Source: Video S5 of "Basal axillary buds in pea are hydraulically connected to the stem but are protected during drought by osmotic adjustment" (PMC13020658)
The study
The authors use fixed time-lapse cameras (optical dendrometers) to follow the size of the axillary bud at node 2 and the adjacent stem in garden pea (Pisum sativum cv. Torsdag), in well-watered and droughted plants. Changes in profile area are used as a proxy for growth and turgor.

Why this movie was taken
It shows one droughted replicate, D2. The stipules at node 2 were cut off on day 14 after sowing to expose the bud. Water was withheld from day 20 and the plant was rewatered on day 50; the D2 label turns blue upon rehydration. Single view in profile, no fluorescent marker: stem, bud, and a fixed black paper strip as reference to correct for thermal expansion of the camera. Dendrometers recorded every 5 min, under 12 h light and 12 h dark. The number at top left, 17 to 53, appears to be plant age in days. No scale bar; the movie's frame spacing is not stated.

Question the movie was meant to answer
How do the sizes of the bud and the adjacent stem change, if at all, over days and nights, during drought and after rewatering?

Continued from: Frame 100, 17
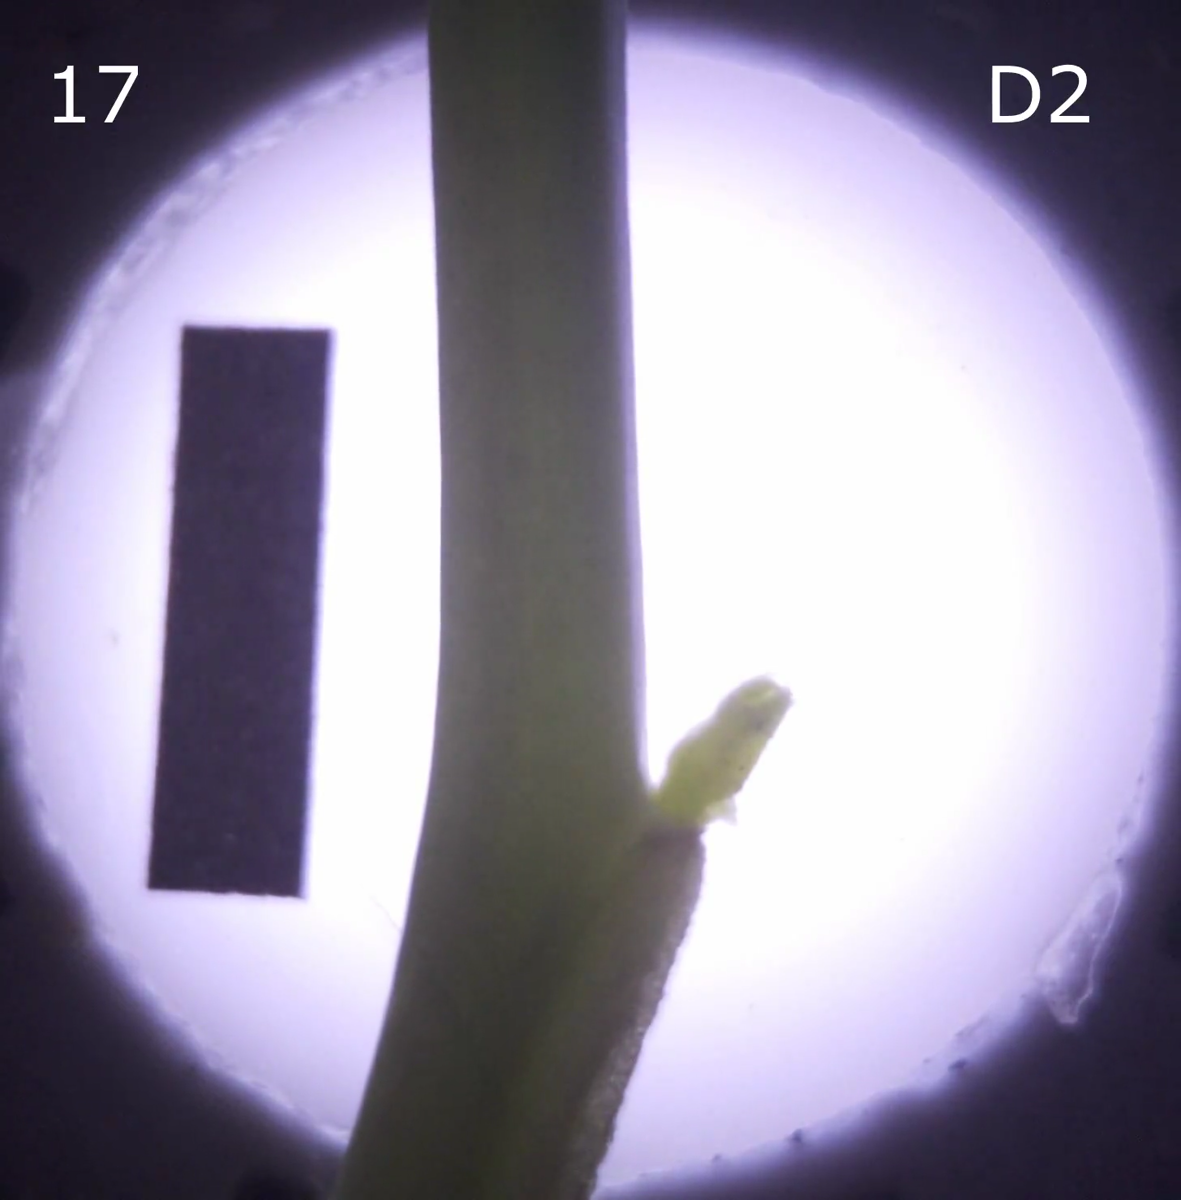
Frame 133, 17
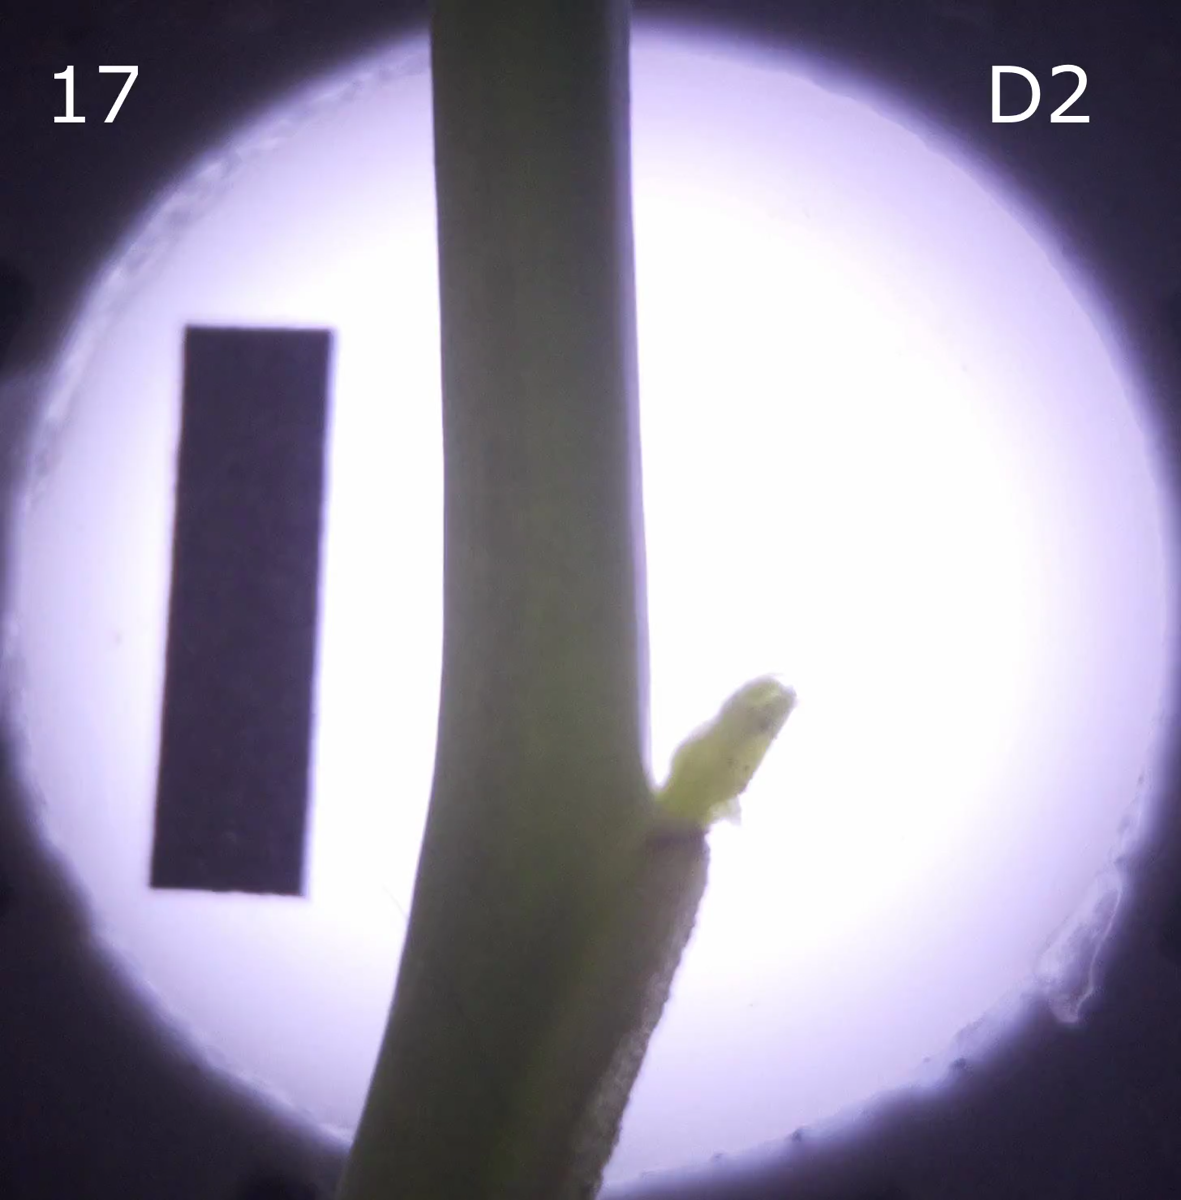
The stem is gaining girth as day 17 ends. Above the node it widens by about 0.7% over this interval and is now about 1% wider than at the start of the day, a change easily missed by eye. The gain continues as the plant passes from the light period into the dark, when falling transpiration would let cortex and pith refill; slow radial growth would add to it. How much is reversible refilling and how much is growth cannot be told from one evening. The bud holds its length to within 1%, along with its angle and closed tip, and no young leaf pushes out of it.

Stem and bud also swing back, away from the paper strip, by about twice as much as the strip itself moves. The slight lean that developed earlier in the day is therefore largely reversing, which fits a daily sway of the shoot on top of camera movement better than lasting bending.

The bud's stillness is compatible with dormancy or very slow growth, but still within day 17 it cannot separate the two. Only the stem has changed measurably so far, so the frames say little about how closely the bud's water status follows it.

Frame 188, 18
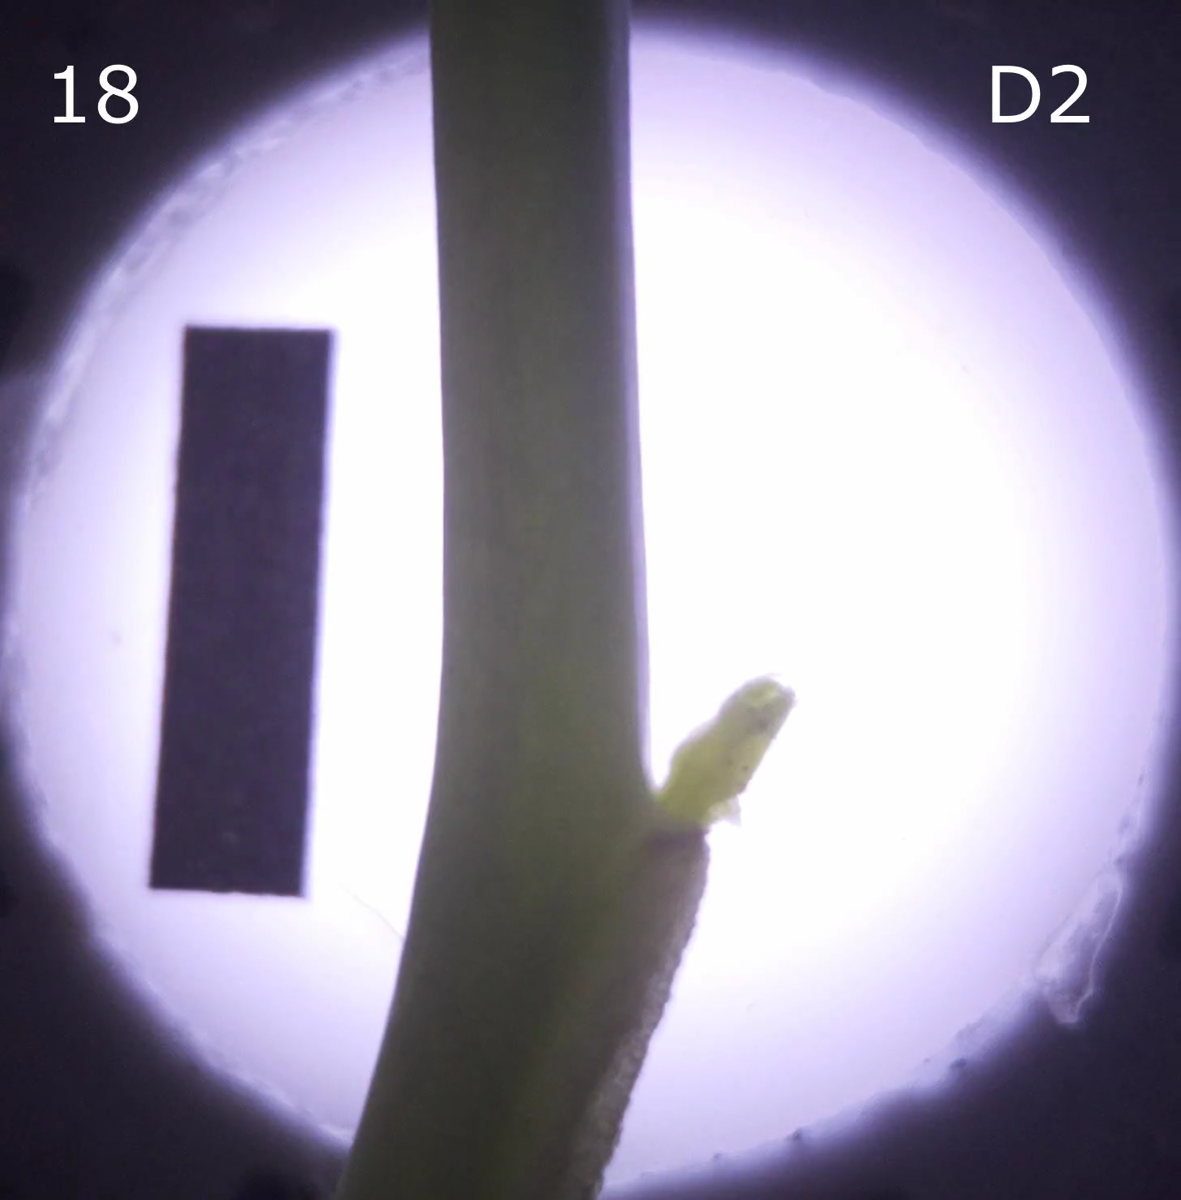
The plant passes into day 18, still two days before water is withheld, with its water balance apparently intact. The stem's flanks stay smooth and keep their spacing to within what the eye can judge, so its cortex and pith show no obvious net swelling or draining. Any exchange of water with the xylem is too small to see here, although a modest daily swing could still emerge from the area measurements.

The bud also keeps its length, angle and closed tip, with no young leaf emerging. Its stillness across the change of date makes rapid outgrowth less likely and fits dormancy, probably maintained by signals from the growing shoot above. Slow growth remains possible, because the date change does not mean a full day has been observed. With neither organ visibly perturbed, this remains a hydrated baseline and does not reveal how closely bud and stem water status are linked.

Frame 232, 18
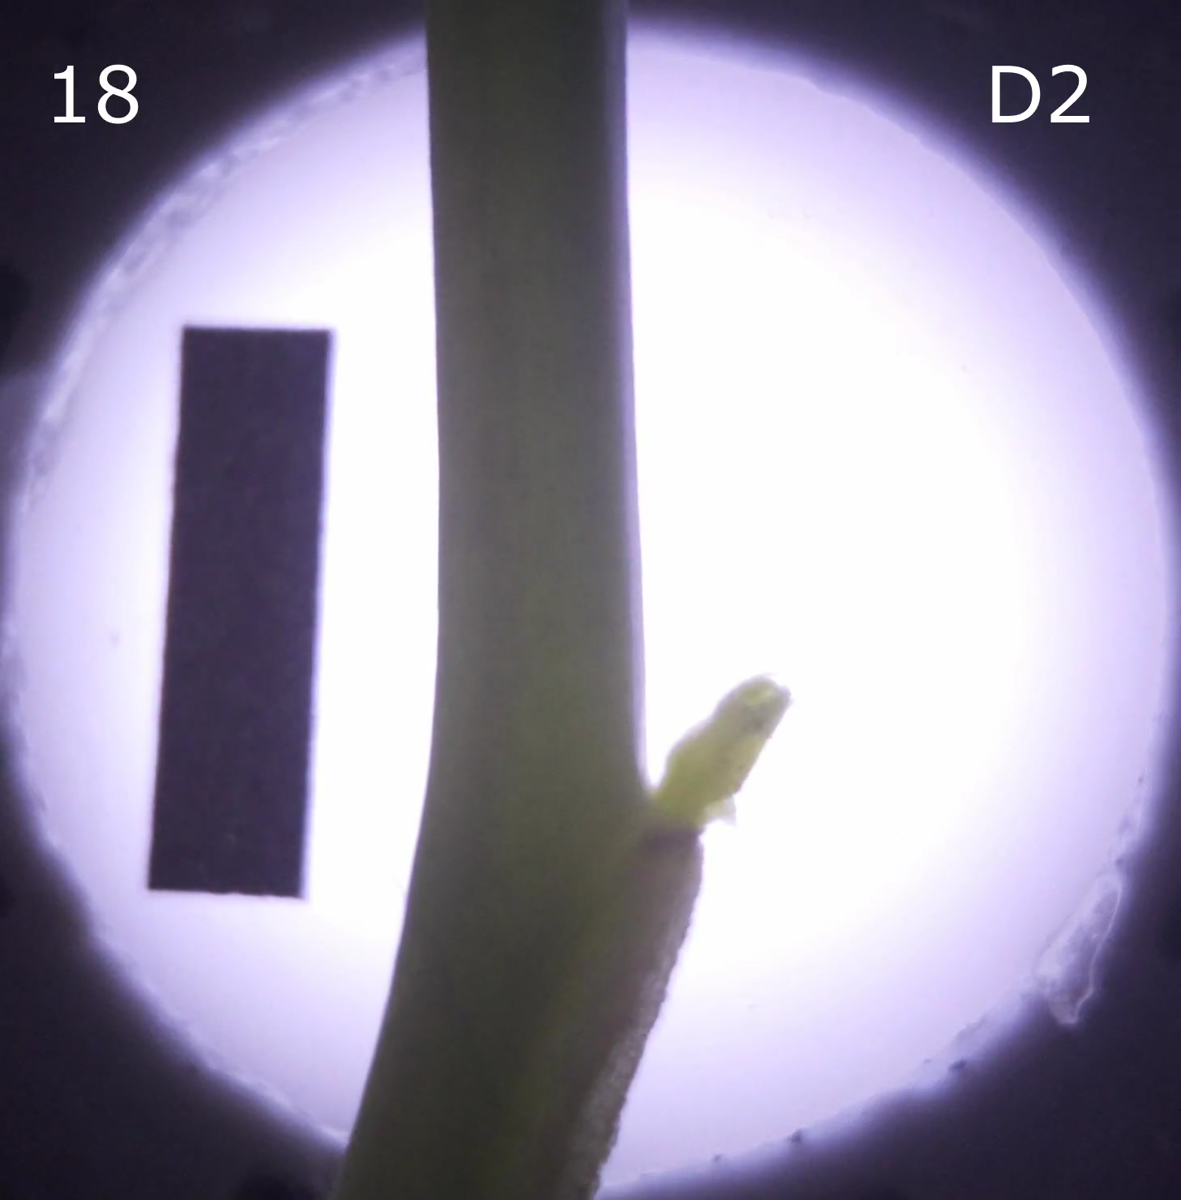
The watered plant continues in water balance through this part of day 18, with no visible change in the size of either organ. The stem's two flanks move together and keep their spacing to within about 0.3%, so its cortex and pith have neither drained nor swollen by an amount the eye can detect, even in the light. The bud keeps its length, angle and closed tip, with no leaf unfolding. The shoot moves toward the paper strip, as it did in the light on day 17, and the strip moves only about a third as far. Most of the displacement is therefore a small lean of the whole shoot that returns with the light period, not a change in tissue volume.

The bud's lasting stillness modestly strengthens the case for dormancy or very slow growth. Since its supply of water looks adequate, the restraint probably comes from hormonal or sugar control rather than lack of turgor, though turgor itself is not measured here.

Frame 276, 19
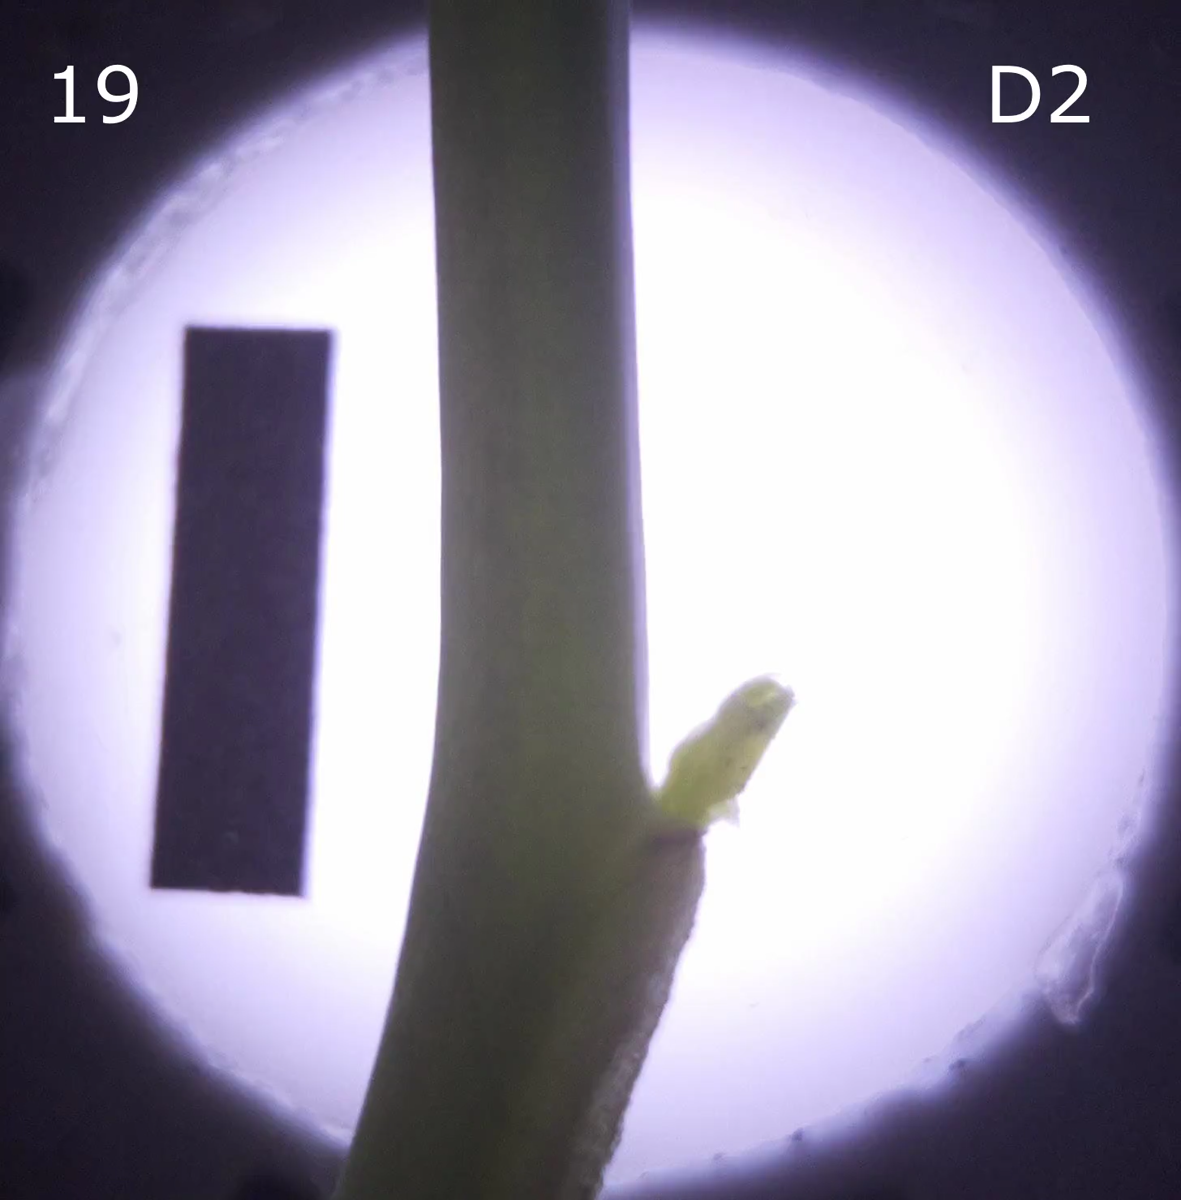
The watered stem is growing slowly in girth while the bud stands still. As day 18 ends, one full day before water is withheld, the stem above the node is about 1.5% wider than at the start of day 17, a change too gradual to catch from one moment to the next. Its flanks stay smooth. It hardly narrows in the light, by less than about 0.3%, and gains mainly from evening into the night. Water uptake therefore keeps pace with transpiration, and the extra night-time turgor is probably spent on lasting expansion of cortex and pith rather than on refilling a daytime loss. The shoot swings back from its daytime lean, about twice as far as the paper strip moves.

The bud keeps its length to within 1%, its angle and its closed tip. A released pea bud can grow measurably within hours (PMC10231355) and would have lengthened visibly over two days, so dormancy or very slow growth is now the better reading. Its stillness beside an expanding stem suggests that its restraint is local and not a shortage of water for the whole shoot.

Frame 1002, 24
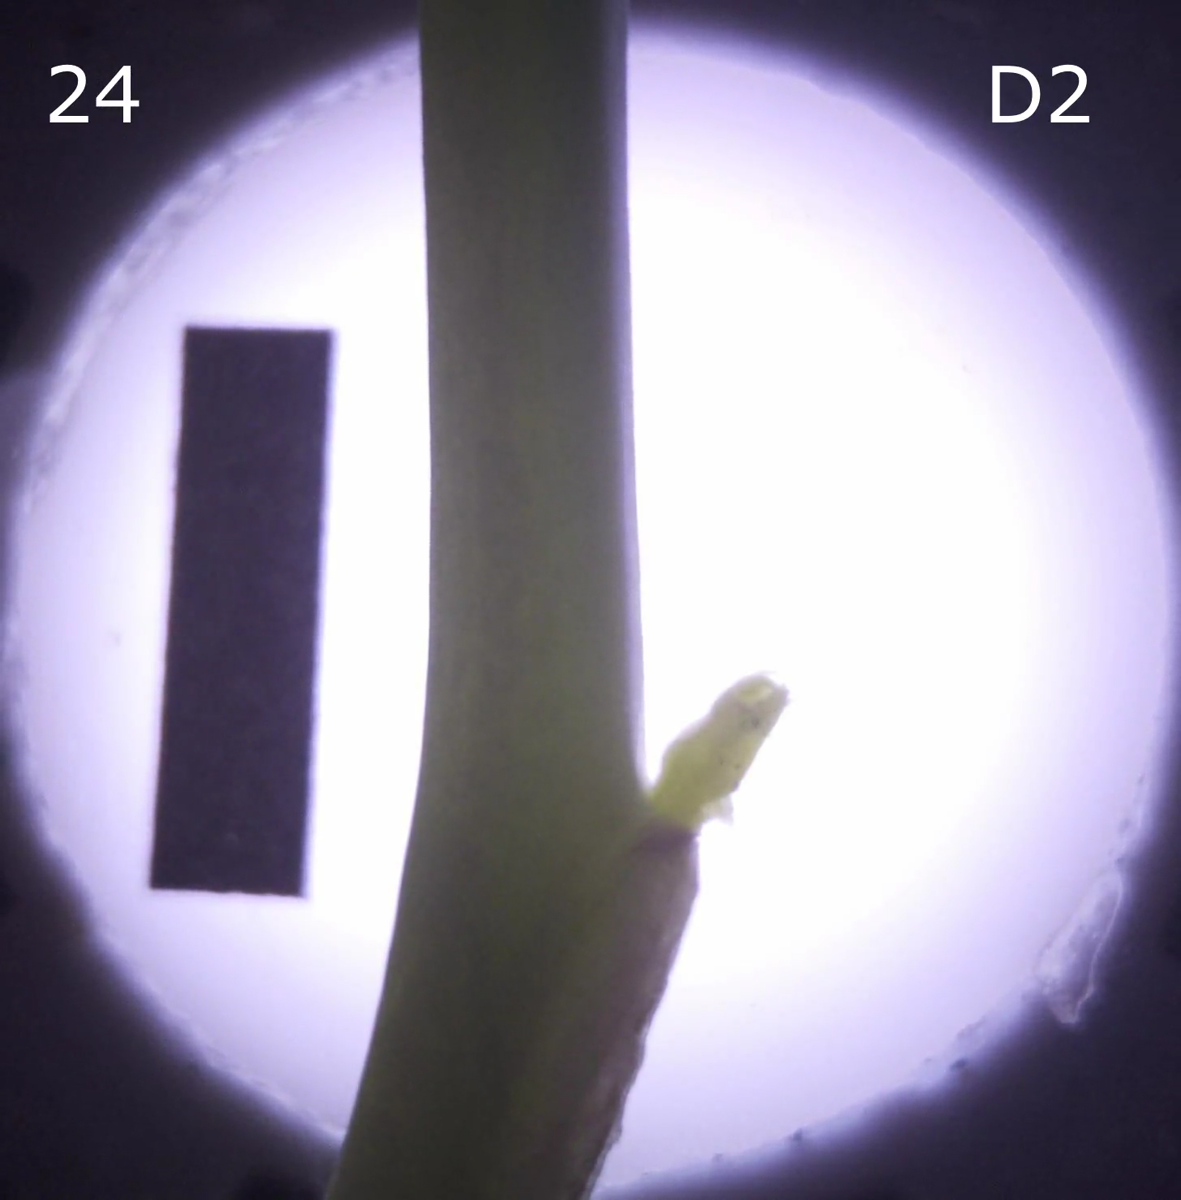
Four days after watering stopped, the stem is still thickening. It has become nearly 3% wider above the node since day 19, while the paper strip keeps its size, and the flank opposite the bud has moved outward most. Its flanks remain smooth. In each light period the stem narrows by only about 0.3%, and each night it gains about 1%, so it ratchets wider. Water left in the soil is therefore probably still meeting transpiration, letting cortex and pith cells stay turgid and continue slow radial expansion, perhaps with some cambial growth.

The bud shows no net growth, with nearly the same length, angle and closed tip, which strengthens the case for dormancy. It is not inert, though: a small daily rhythm has emerged, in which its profile area falls by roughly 2% in the light and returns in the dark. The bud therefore probably loses a little water to the transpiring shoot by day and refills at night, relatively more than the stem beside it appears to. Full recovery each night means that neither organ yet carries a lasting water deficit.

